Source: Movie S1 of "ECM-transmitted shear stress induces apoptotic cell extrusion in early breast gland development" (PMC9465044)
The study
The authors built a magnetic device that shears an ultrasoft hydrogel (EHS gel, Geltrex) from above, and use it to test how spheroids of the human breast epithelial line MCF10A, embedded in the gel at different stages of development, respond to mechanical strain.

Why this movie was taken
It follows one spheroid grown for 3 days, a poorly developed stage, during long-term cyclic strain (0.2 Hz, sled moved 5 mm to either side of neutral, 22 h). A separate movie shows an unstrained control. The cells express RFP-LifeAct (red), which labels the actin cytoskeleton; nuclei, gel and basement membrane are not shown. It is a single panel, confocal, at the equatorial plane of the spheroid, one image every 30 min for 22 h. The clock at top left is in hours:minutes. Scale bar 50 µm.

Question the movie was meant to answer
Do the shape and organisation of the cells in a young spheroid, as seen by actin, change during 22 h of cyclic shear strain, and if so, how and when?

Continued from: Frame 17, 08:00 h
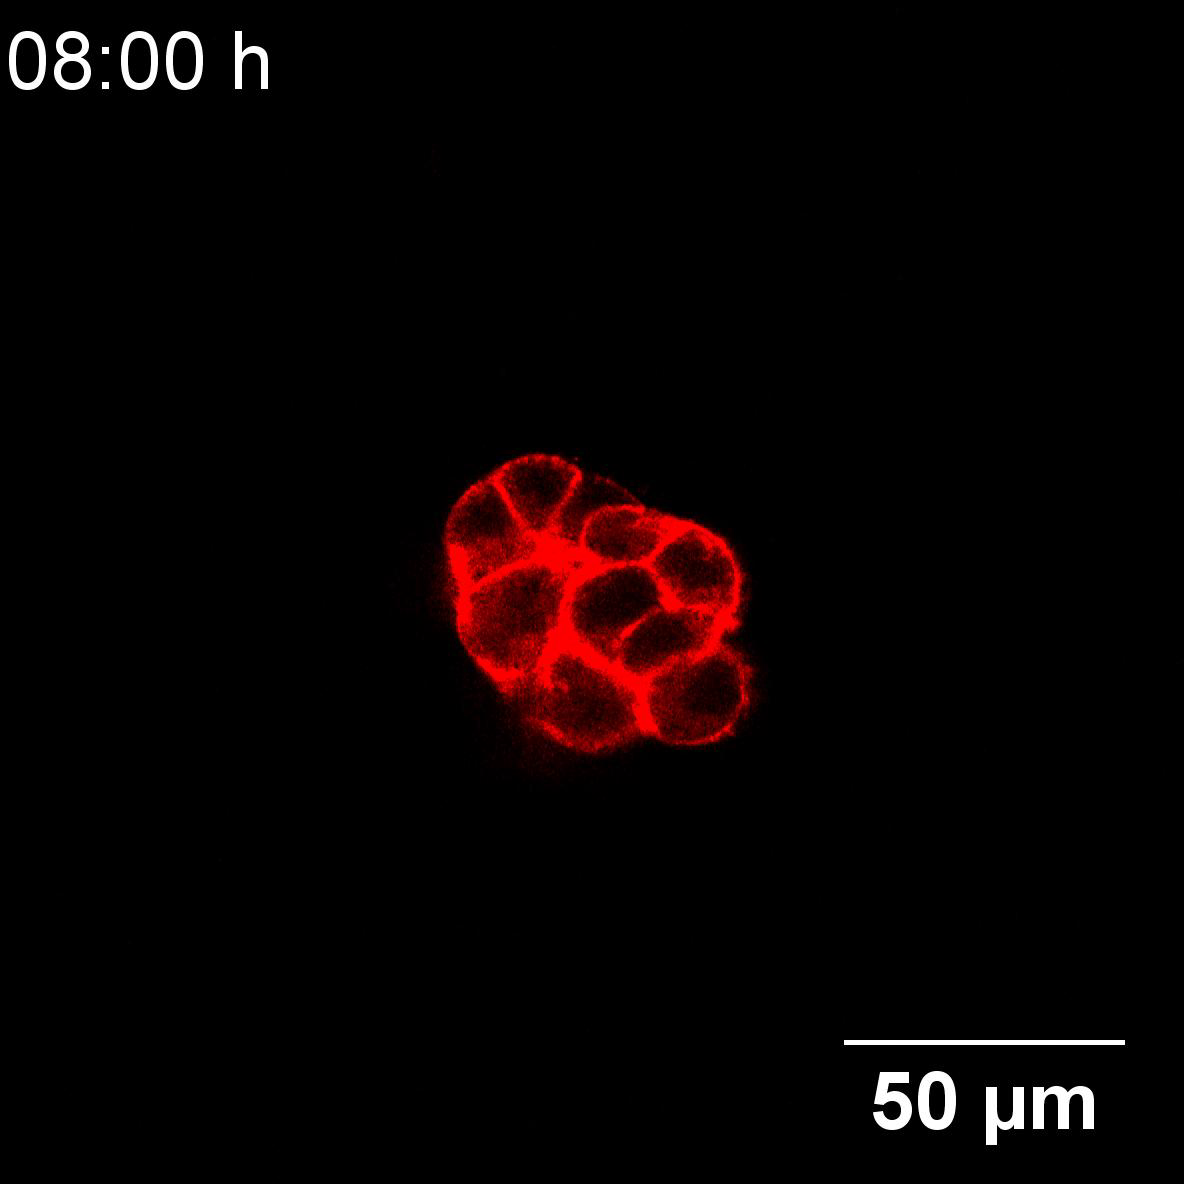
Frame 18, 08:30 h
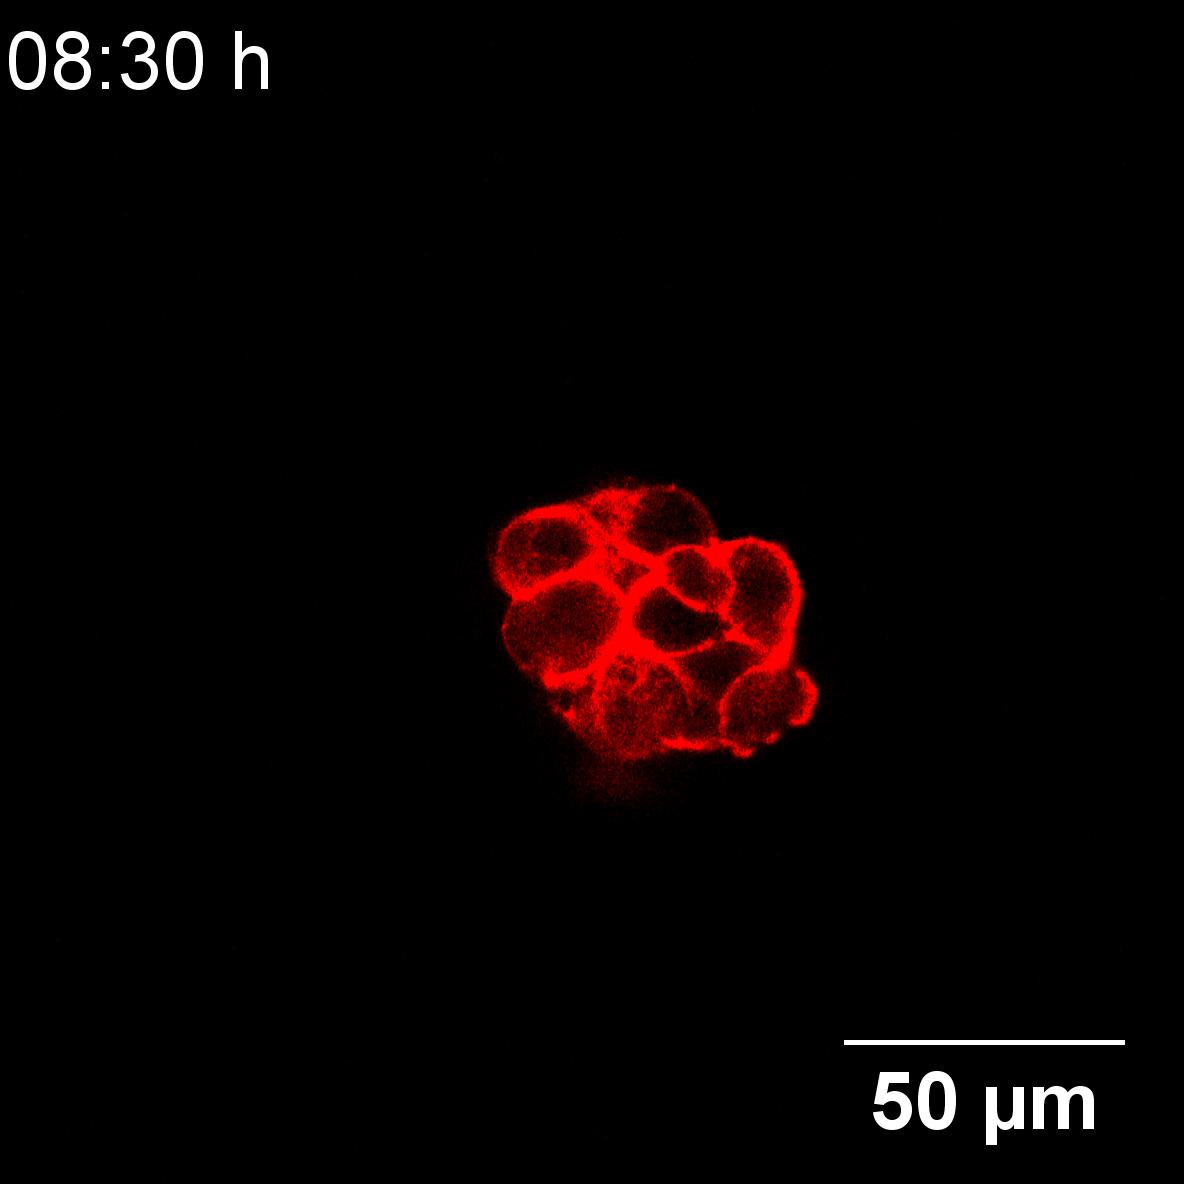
The outer cells now remodel their gel-facing cortex while the core holds still. One rounded cell at the end of the spheroid, smooth-edged at 08:00, carries a thick LifeAct cap about 10 µm long and several small knobs along its free surface. These are probably blebs with actin re-formed beneath their membrane, or short ruffles. Strong cortical contraction or weak membrane attachment could produce them, as could mitotic rounding or early cell death; one frame cannot decide. Unlike the fine spikes at 03:30, they are blunt, and the cell remains attached.

The large flank cell and the inner cell keep their places beside the thick actin seam, so turning has nearly paused there. A small cell from the rim now sits deeper and indents the inner cell, supporting local rearrangement. Elsewhere the outer cells round into separate lobes, and mesh-like LifeAct suggests grazed cortices, so tilt contributes. Length stays about 66 µm. The roughly 10 µm shift of the whole spheroid may again be gel movement.

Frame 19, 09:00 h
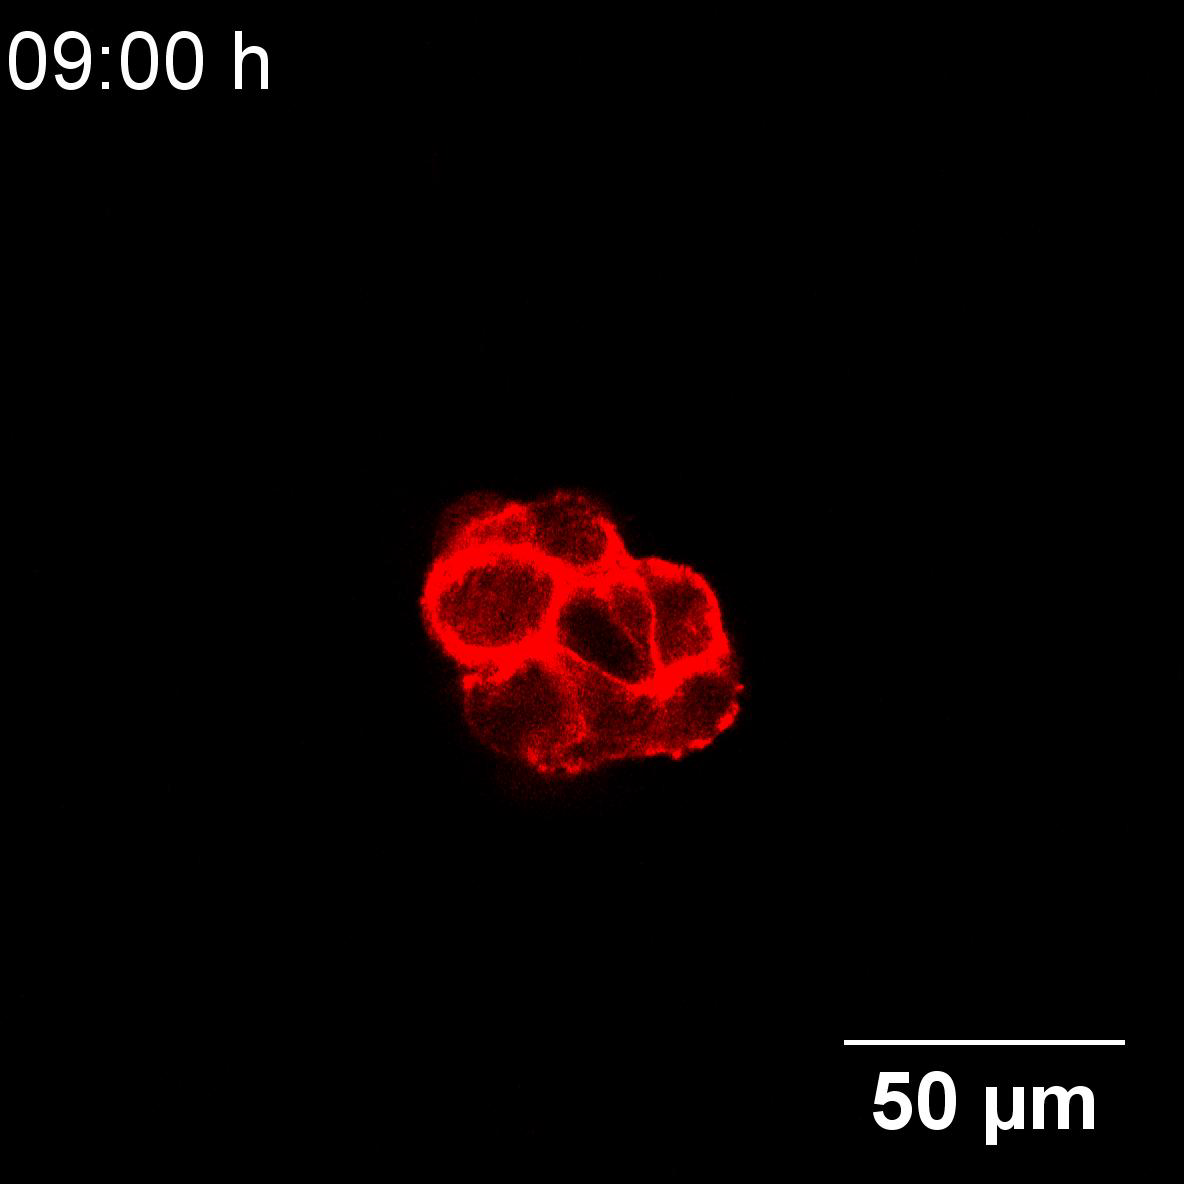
The spheroid redistributes its actin around individual cells and resumes uneven turning. The large flank cell, whose gel-facing cortex was thin at 08:30, is now enclosed by a thick LifeAct ring. Increased cortical tension, perhaps with mitotic rounding, could cause this, but an oblique cut through curved, apposed cortices would also broaden it.

The flank cell moves roughly 15–20° clockwise around the cluster and the inner cell's long axis tilts the same way, whereas the end cell hardly advances. The small cell beside the inner cell becomes a narrow wedge, bounded by thin contacts, while actin gathers at a vertex at the inner cell's far end. Compression during local rearrangement is likely; tilt remains possible.

The end cell loses its rounded bulge and thick cap, keeping only small knobs at its edge. Such quick reversal favours transient blebs or ruffles and weakens the mitosis and death explanations. The section stays about 64 µm long, with no detachment. Its 13 µm shift may again be gel movement.

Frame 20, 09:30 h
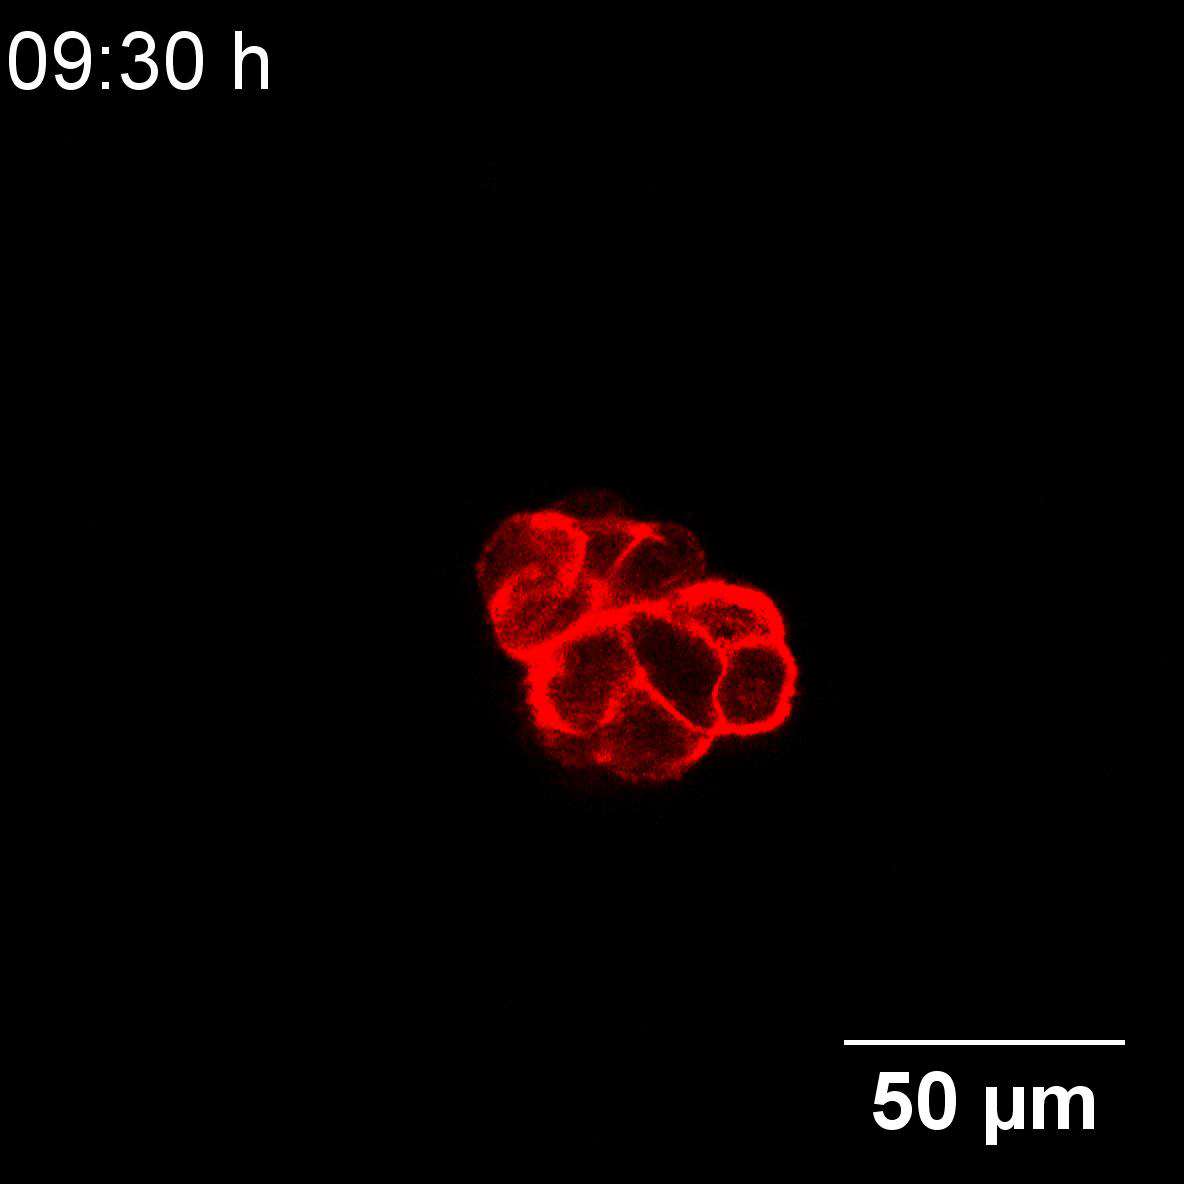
The spheroid sorts its actin into a continuous seam between two groups of cells while clockwise turning carries on. LifeAct now runs unbroken from a notch in one flank to a notch in the other, perhaps a shared, tense interface that pinches the cluster, although stacked cortices cut together would also look thick. The inner cell tilts about 10° further clockwise and broadens, and the narrow wedge beside it is gone, either displaced or out of plane.

The heavily ringed flank cell is replaced by two smaller profiles meeting at a curved contact. Division after mitotic rounding would fit this timing, but so would a neighbour rotating into view; no cleavage furrow was seen.

The cell behind it thickens its gel-facing cortex, with a finely ragged edge, while the end of the spheroid is smooth and has lost its knobs, so surface activity shifts from site to site. Length holds near 62 µm and no cell leaves. The roughly 10 µm displacement may again be gel movement.

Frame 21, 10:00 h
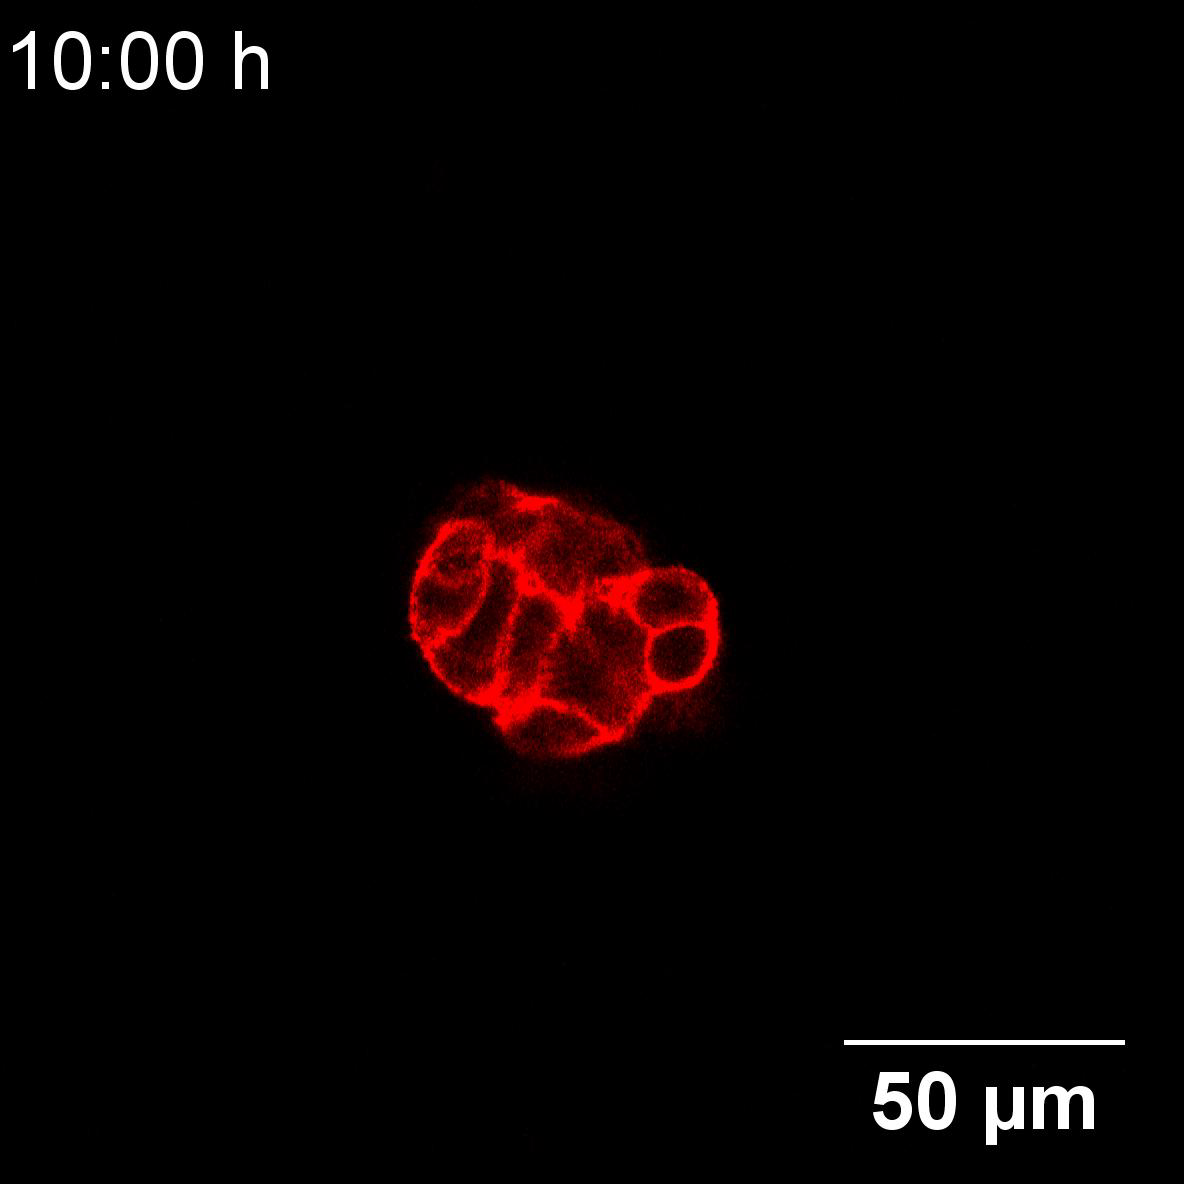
The spheroid becomes compact again and breaks up the actin seam that divided it, so the two-lobed state was short-lived. Its long axis falls from about 62 to 57 µm, and the flank notch nearer the former ringed cell is filled by smooth-edged cells. LifeAct remains as separate thick patches around the middle with a gap between them, arguing against a stable contractile cable.

On that flank, an oval cell crossed by a curved contact and a row of parallel, elongated cells lie where the two profiles replaced the ringed cell at 09:30. No clear pair of rounded daughters emerges there, so a division remains unsupported.

At the opposite end of the spheroid, two small rounded cells, each roughly 12 µm across, share a thin contact inside a common outer cortex. They sit where two profiles lay at 09:30, well away from the ringed cell, so they should not be taken for its daughters.

These end cells barely turn around the cluster, while a broad, diffusely labelled cell replaces the earlier inner cell. Rotation about an axis near them could do this, as could rapid rearrangement. The ragged gel-facing cortex is also gone, and no cell leaves. The shift of about 13 µm may again be gel movement.

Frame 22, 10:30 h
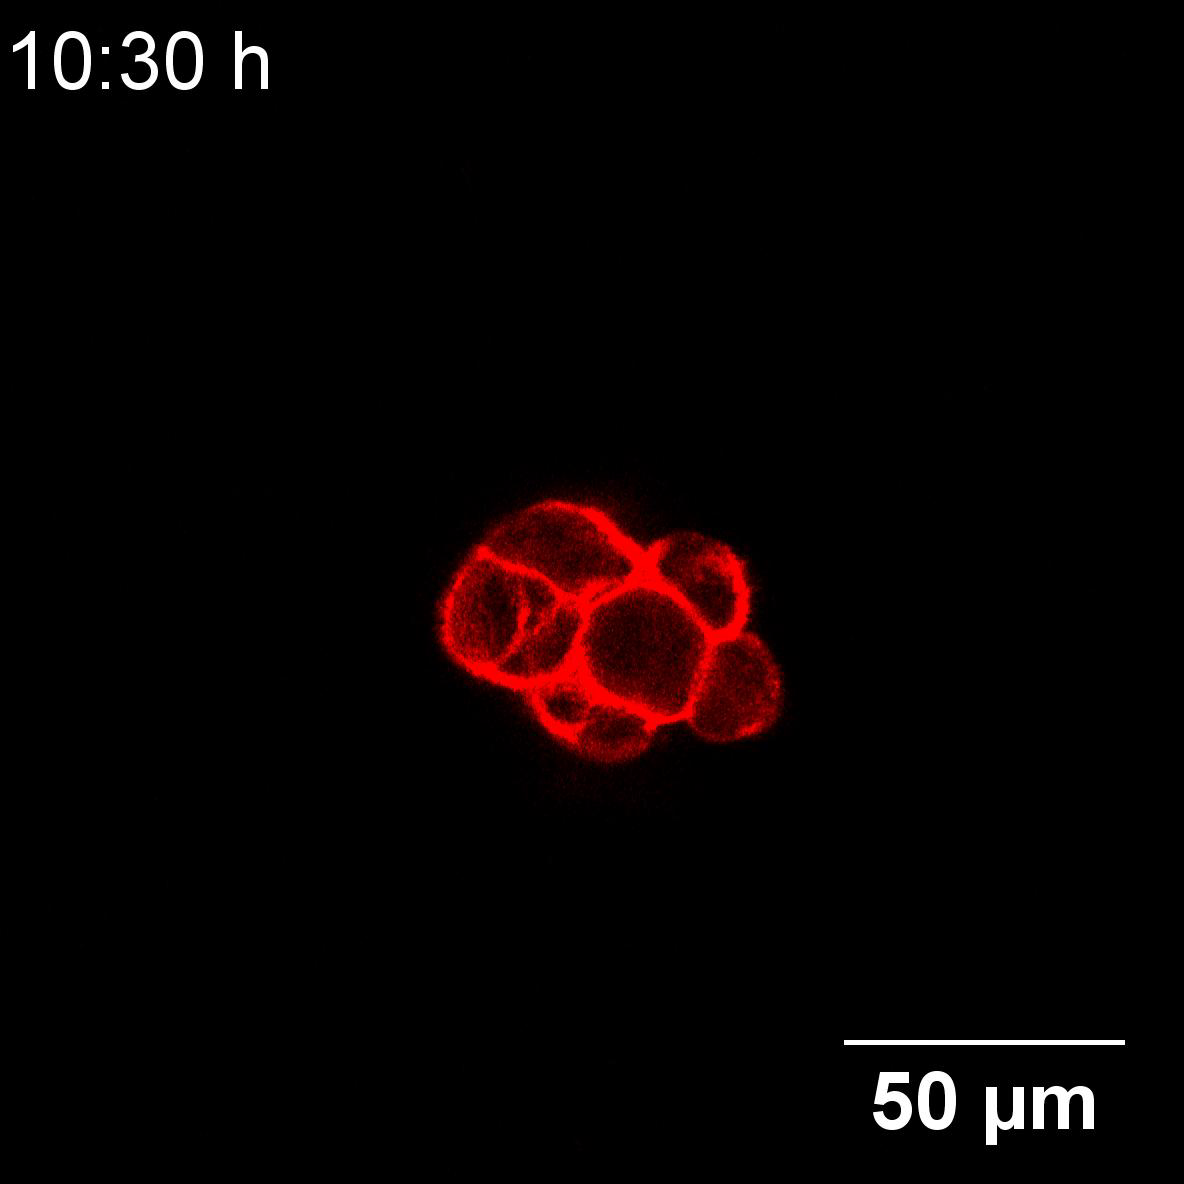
The young spheroid again arranges its outer cells around one large inner cell, bound together by thick actin-rich contacts. That inner cell is a polygon about 22–25 µm across, ringed by LifeAct and probably the broad, hazy profile from 10:00 now cut through its middle. Its diffuse interior signal argues against a lumen. The hazy flank has also become a sharply bounded dome, so a change in cutting level probably explains much of the apparent rearrangement; tension shared along these contacts could add to it.

The small pair at the end of the spheroid has given way to two outer lobes of about 17–18 µm each, with a deep notch between them and little shared contact. They may be the same two cells cut nearer their middles, which have rounded apart from one another, or other cells brought into the section. Each lobe stays anchored to the inner cell, so the outer cells now hold more to the core than to each other.

Length returns to about 62 µm, so the compaction at 10:00 was transient or partly a sectioning effect. No cell detaches.

